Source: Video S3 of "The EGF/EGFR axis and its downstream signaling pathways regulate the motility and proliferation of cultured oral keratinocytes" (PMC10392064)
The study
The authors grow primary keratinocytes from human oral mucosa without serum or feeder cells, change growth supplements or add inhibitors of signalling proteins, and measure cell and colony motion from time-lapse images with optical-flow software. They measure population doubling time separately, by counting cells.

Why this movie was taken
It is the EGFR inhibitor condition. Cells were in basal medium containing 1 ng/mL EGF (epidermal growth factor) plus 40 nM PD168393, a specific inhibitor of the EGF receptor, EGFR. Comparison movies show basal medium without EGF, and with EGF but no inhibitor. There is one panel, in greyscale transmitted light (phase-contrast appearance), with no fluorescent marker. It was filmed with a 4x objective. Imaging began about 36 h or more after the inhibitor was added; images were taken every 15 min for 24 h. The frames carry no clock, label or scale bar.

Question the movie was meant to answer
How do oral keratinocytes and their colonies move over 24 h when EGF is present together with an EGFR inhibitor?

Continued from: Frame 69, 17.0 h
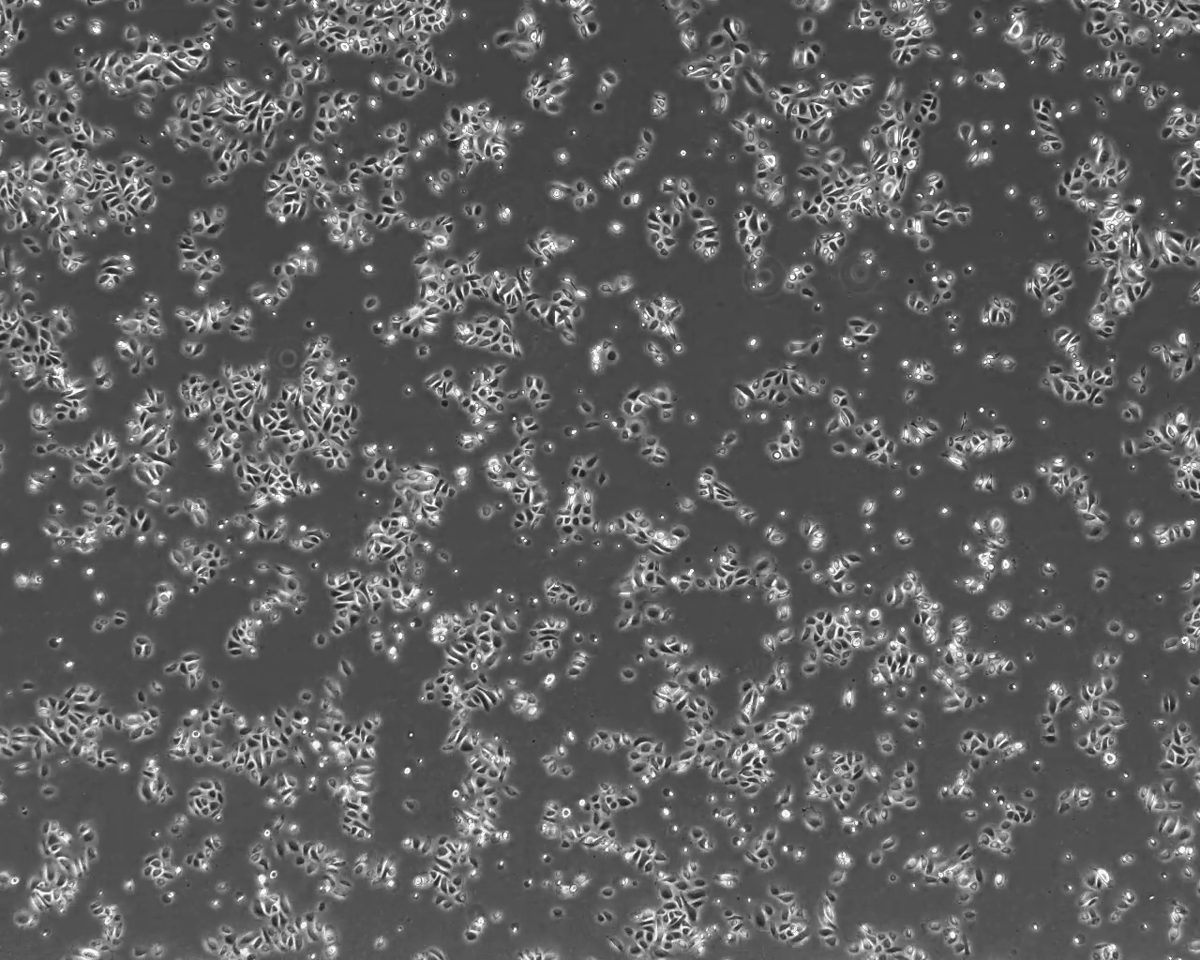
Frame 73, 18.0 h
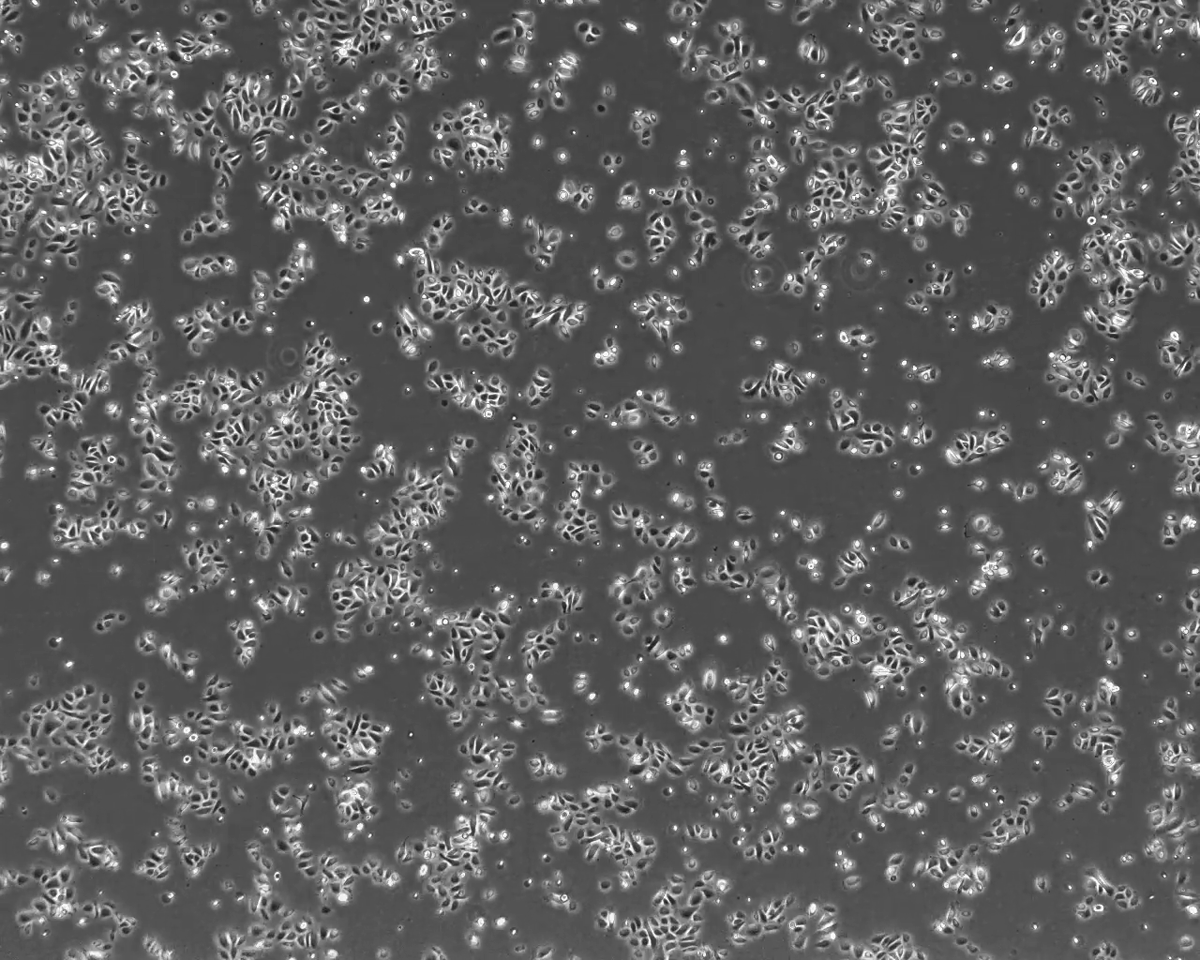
The keratinocytes of the large fused colony stay loosely packed but still form one colony, with EGFR inhibited. Interior gaps shift without dispersing it, and its lower part trails loose cells from about 17.5 h. At the opposite upper corner, its cells reach a neighbouring strip by 18 h. That strip has meanwhile thinned into a file, so the contact may be slight.

Above, two clusters close the cleft between them by about 17.5 to 17.8 h and remain one broad sheet. Nearby, a curved group splits by 17.8 h, and its upper half then meets a file descending from another colony, leaving the lower half separate. A branched colony gathers its body while its lower limb separates almost completely.

Interior cells probably make and break cadherin contacts as they crawl, so a loosened sheet need not scatter. In the curved group, splitting comes before the new contact, so pulling by the new partner cannot explain that break; the group's own crawling or contraction is likelier.

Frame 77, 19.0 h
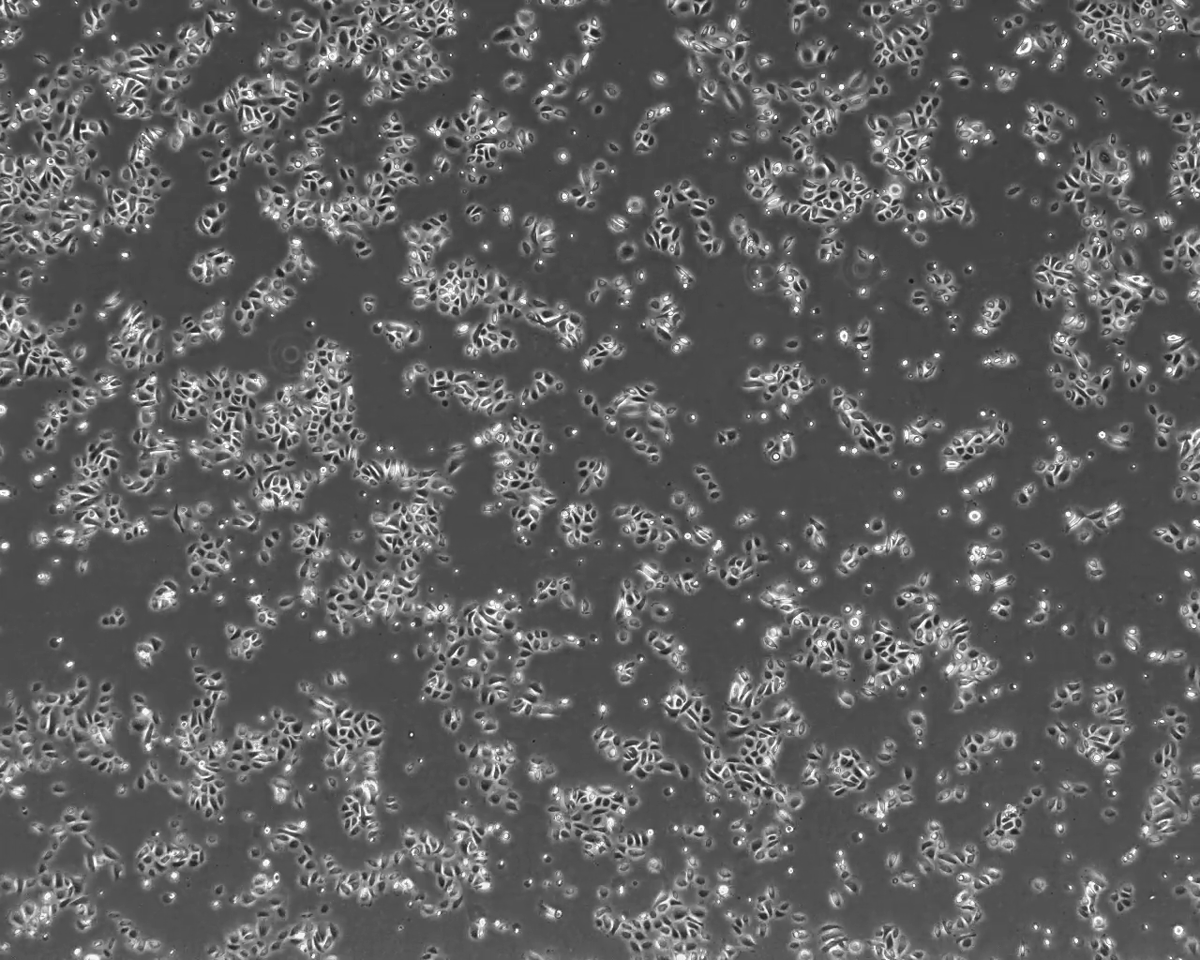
The large fused colony gains a new partner at one corner while other contacts loosen, with EGFR still inhibited. A small group lying between its lower corner and the neighbouring colony connects the two by about 18.5 h, and the bridge persists at 19 h. Several bridge cells lie side by side, their long axes crossing the bridge, so they are not being stretched along it. They could be crawling broadside or simply packed together. Broadside movement is common in the companion EGF field, where nearly half the steps of elongated cells run within 30° of broadside; here that share is 38% after 12 h, barely above the one third expected by chance. The bridge therefore weakens the tension reading for this link only. The colony's trailing lower cells gather into a compact lobe by 19 h.

Beside it, two clusters merge by 18.5 h and stay joined. Above, the curved group's upper half loses its new contact with the descending file by about 18.2 to 18.5 h, while its lower half rounds up. A colony farther up opens internal gaps.

Cells between colonies thus probably act as stepping stones, shortening the distance each edge must crawl before cadherin junctions can form.

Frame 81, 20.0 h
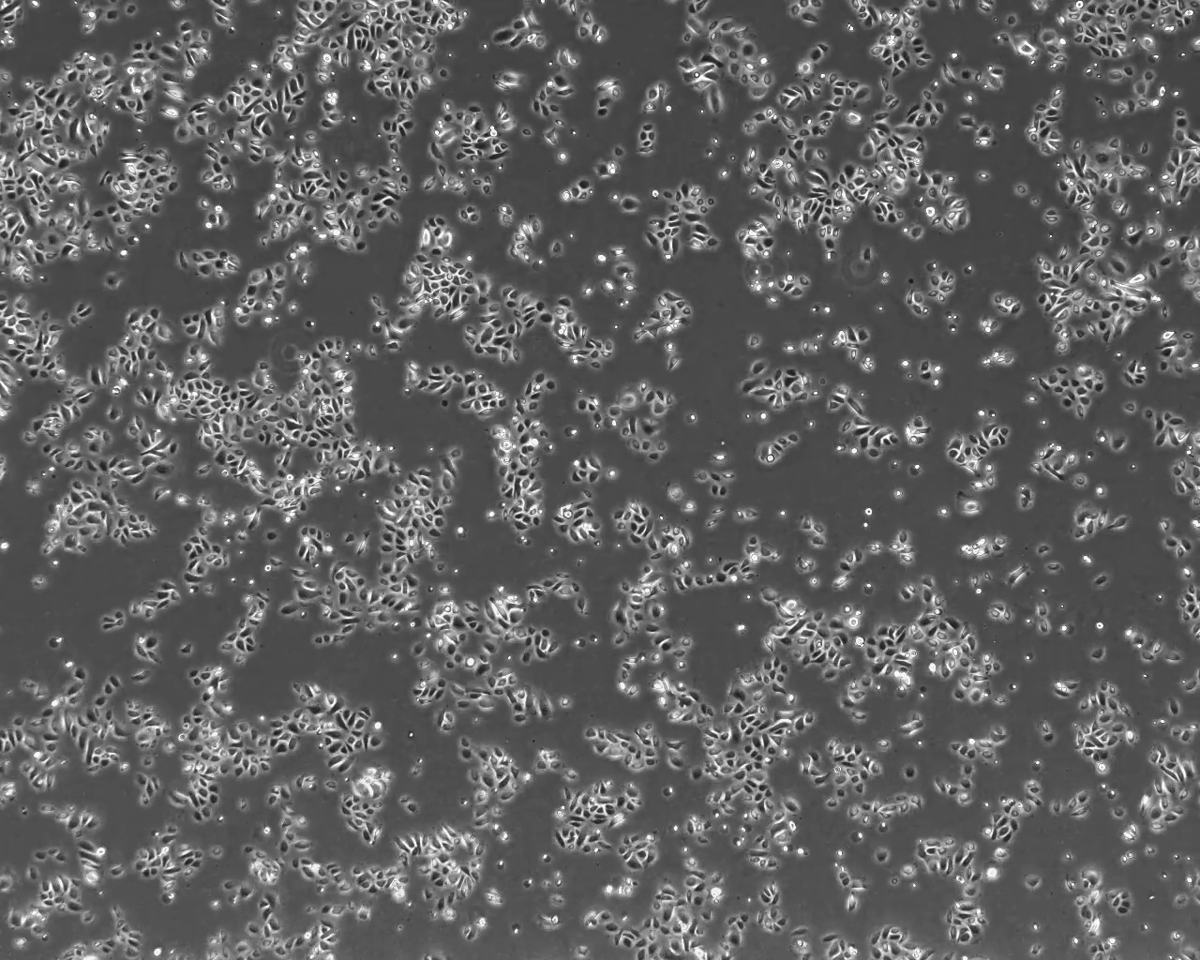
The keratinocytes undo the newest bridge while making contacts elsewhere, still with EGFR inhibited. The cells lying side by side between the large fused colony and its lower neighbour thin out from 19.2 h, and by 19.5 to 19.8 h the remaining ones sit against the large colony, with a narrow gap on the neighbour's side. My stepping-stone idea therefore explains brief contact at most, not stable fusion. Inside the large colony, a bare gap opens above its lower lobe by about 19.5 h and persists, yet the lobe stays attached by its sides.

Farther along, a straggling group gathers into a compact island by 19.8 to 20 h. An arched colony above fills into a broader sheet by 19.5 h, and a strip joins the top of a nearby column.

Bridge cells probably crawled back toward the large colony, releasing cadherin contacts on one side. Retraction under tension could look similar.

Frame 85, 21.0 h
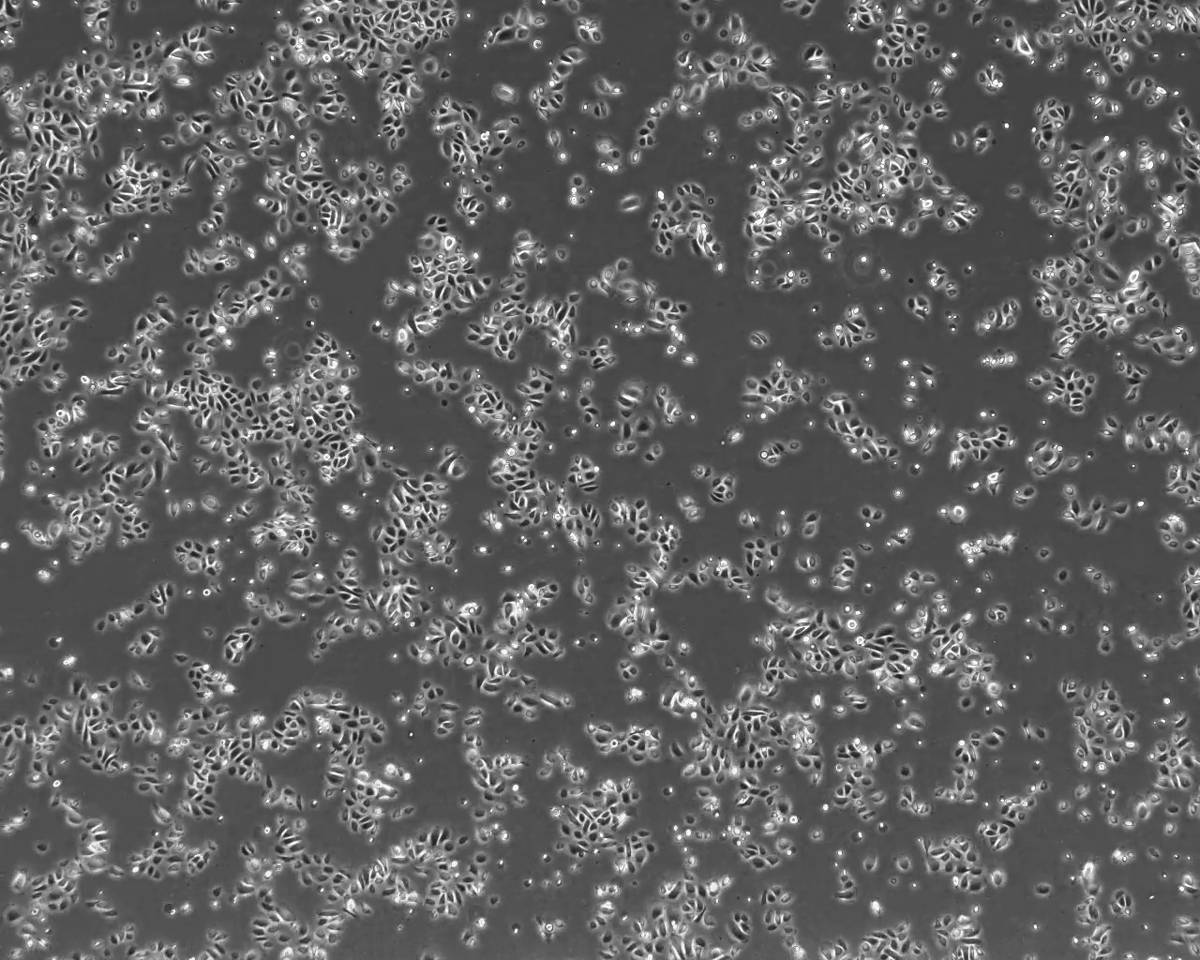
The large fused colony gives up part of its lower lobe to a neighbour, still with EGFR inhibited. The cells around the bare gap above that lobe loosen at 20.5 h and the side connections thin. By 20.8 to 21 h the lobe has divided: its upper and side cells stay with the body, while its lowest cells move outward and fuse with a small island that already lay below. The compact cluster seen at 21 h is therefore a joint one, with at most loose, scattered cells between it and the body. The lobe's attachment noted at 20 h was temporary for these cells. The body stays closely packed, so adhesion has failed along one weakened zone rather than throughout the colony.

Other cells gain partners. Above, two small groups stretch toward each other and link into one diagonal file by 20.8 h, while the foot of the nearby column spreads sideways to meet adjacent groups. A compact colony on the other side of the body loosens and opens gaps.

Cells bordering the gap probably crawled to either side, leaving too few cadherin contacts to hold the lobe together. Pull from the new partner below, or actomyosin contraction, could have helped break those contacts.

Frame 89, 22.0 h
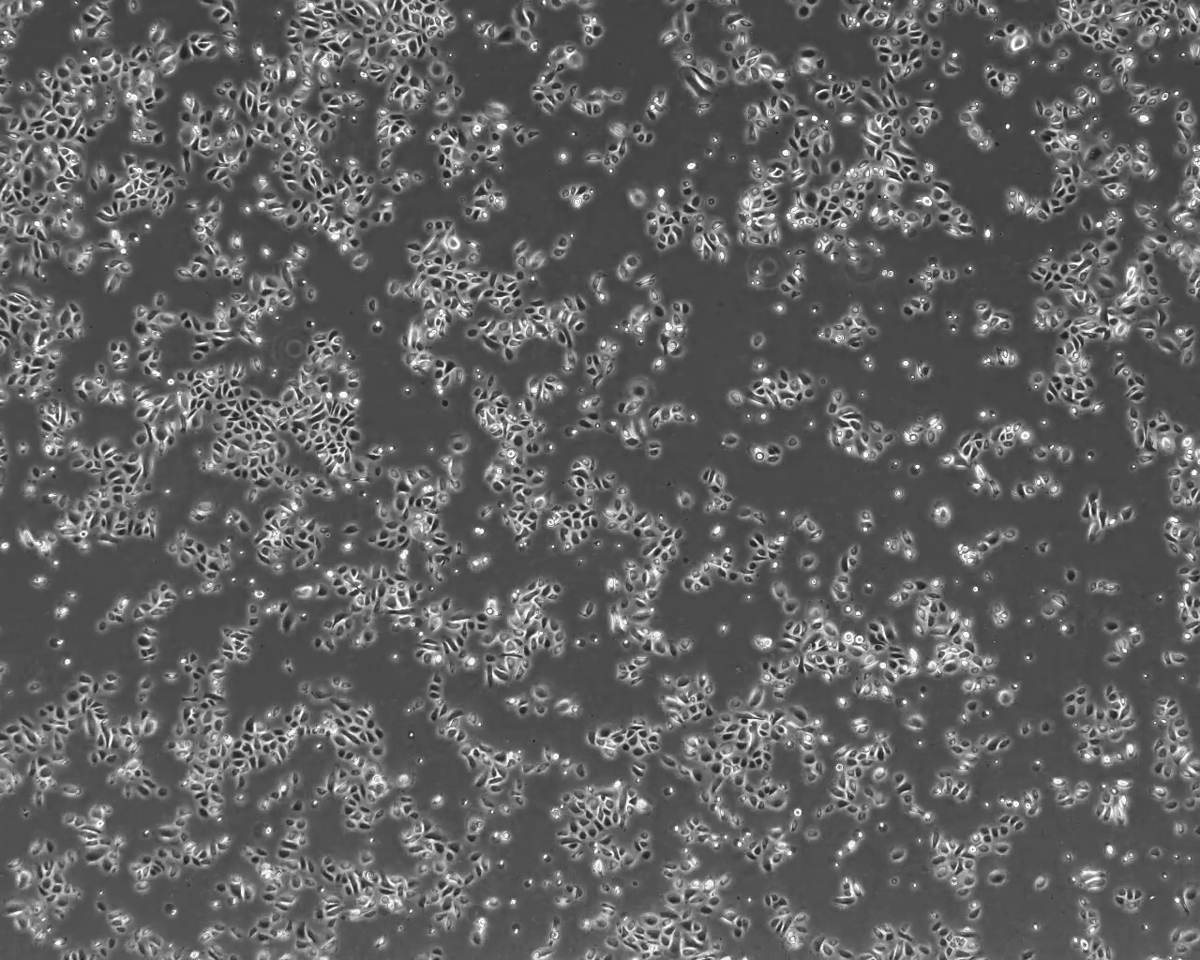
The large fused colony tightens while the cluster it shed reaches back toward it, still with EGFR inhibited. Its loose lower cells are drawn in between 21.5 and 22 h, leaving closely packed cells along part of the lower margin. The cluster below, built from lobe cells and the neighbouring island, is never far away: one or two elongated cells lie in the gap at 21.2 to 21.5 h, a short row of cells reaches up from the cluster by 21.8 h, and at 22 h a thin chain meets or nearly meets cells at the body's edge. The clean break thus lasts well under an hour. The colony's flank still trails a loose stream of elongated cells toward outlying groups.

Above and to one side, two neighbouring colonies close the gap between them by about 21.5 to 21.8 h and form one broad, curved sheet at 22 h. Nearby, a compact group spreads by 21.2 h into a short file and then a straggling cluster, approaching the strand below.

The body probably compacts as actomyosin tension acts through cadherin junctions, or as edge cells crawl inward; phase contrast cannot separate these. Compaction and spreading in neighbouring groups during the same hour favour local control over a culture-wide change in adhesion, and motility has clearly not run down late in the recording.

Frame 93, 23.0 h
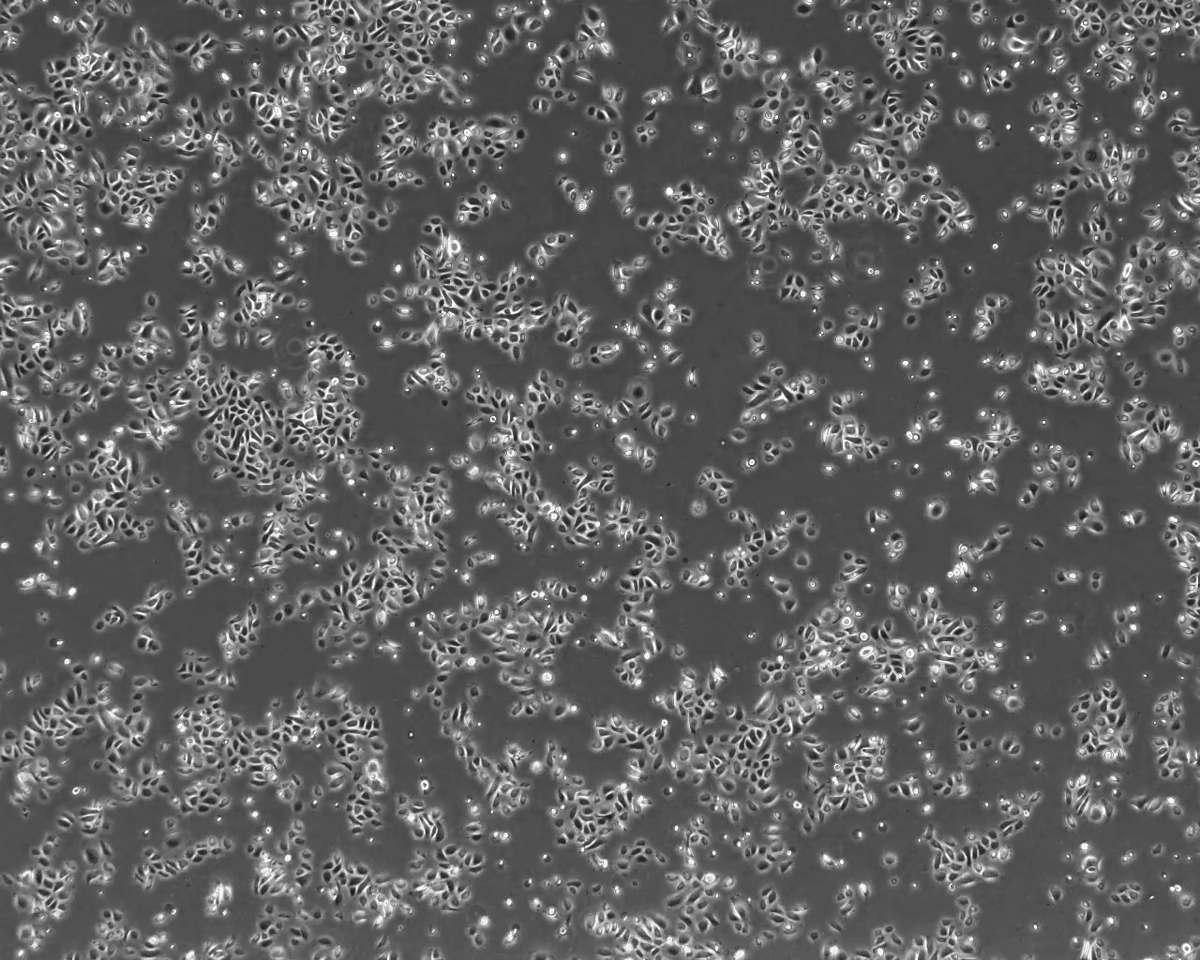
The keratinocytes consolidate the new link between the shed cluster and the large fused colony, with EGFR still inhibited. The thin chain seen at 22 h gains bright, elongated cells by about 22.2 h, and by 22.5 to 22.8 h the cluster opens into a loose strip with two limbs that reaches the body's lower edge. The link stays loose but persists at 23 h, so this separation too was reversed. The body's other upper arm meanwhile loosens, opening small gaps between its cells.

The arched strand above breaks by 22.2 h. Its cells on one side gather into a compact cluster, while those on the other straggle down and appear to meet the body's upper corner by 22.8 h. The broad curved sheet nearby loses its lower limb as a small separate group.

Both sides probably crawl into the gap and rebuild cadherin contacts. The cluster's lengthening fits crawling better than contraction, which alone would keep it compact.

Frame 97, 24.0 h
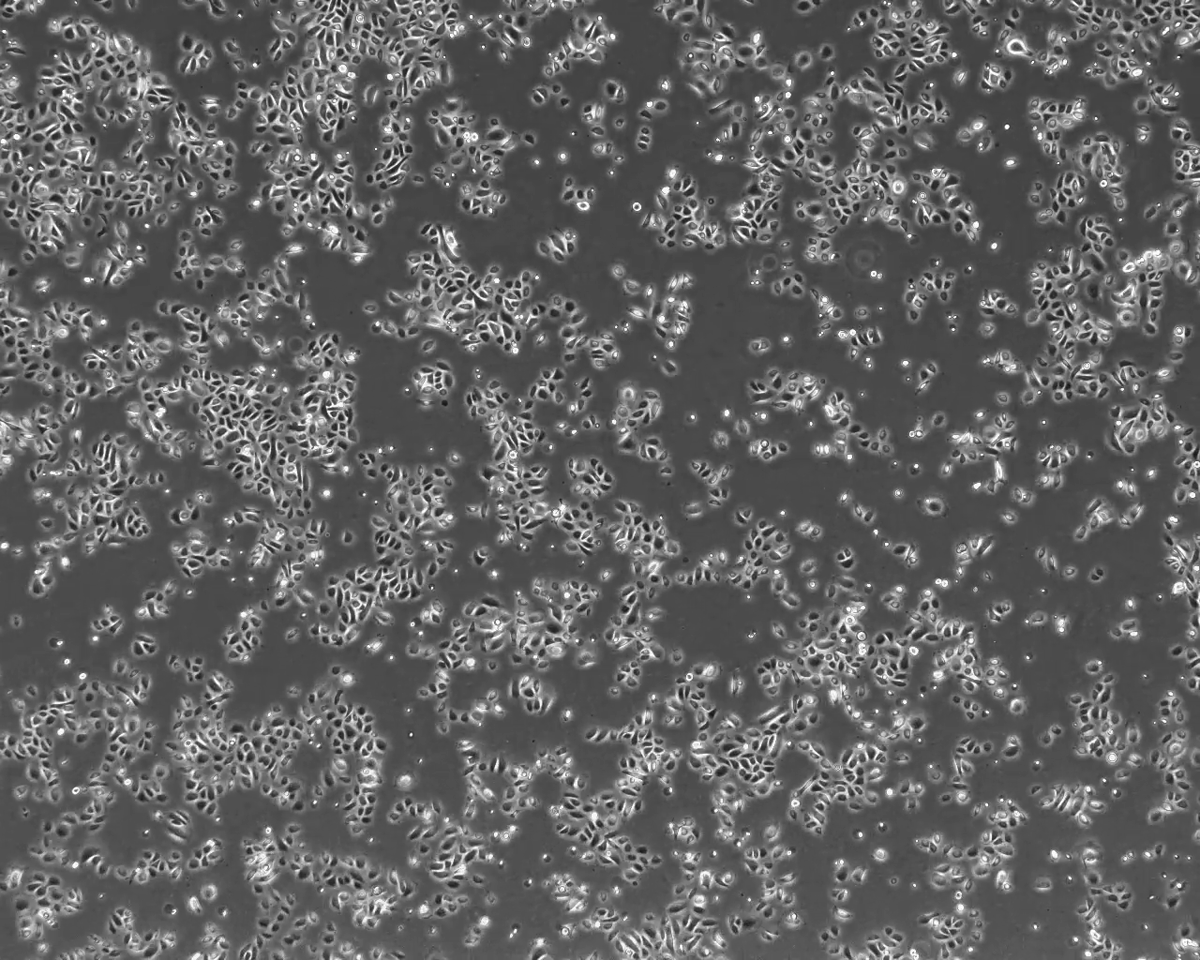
The keratinocytes are still rearranging at the end of the recording, with EGFR inhibited, so motility persists through the whole 24 h. A few cells between two groups line up into a file that joins them by about 23.5 h, and at 24 h the chain, one or two cells deep, still closes one side of a bare area. Several of its cells lie side by side across the chain, which argues against stretching along it; close packing or broadside crawling could both give this.

On the opposite side of that bare area, a compact projection draws out into a file, while cells beside it reach the colony below and form a loose column by 24 h. The band of elongated cells joining neighbouring colonies there thins. Nearby, stragglers round up into a compact island, and farther away two clusters link into an arc.

In this last hour cells move about twice as far per 15 min as in the first 3 h, about one and a half times as far as in the field without EGF, and slightly farther than in the field with EGF, which has become much more crowded and slowed. Integrin-based crawling and reversible cadherin adhesion probably sustain the exchange through EGFR-independent or recovered EGFR signalling.

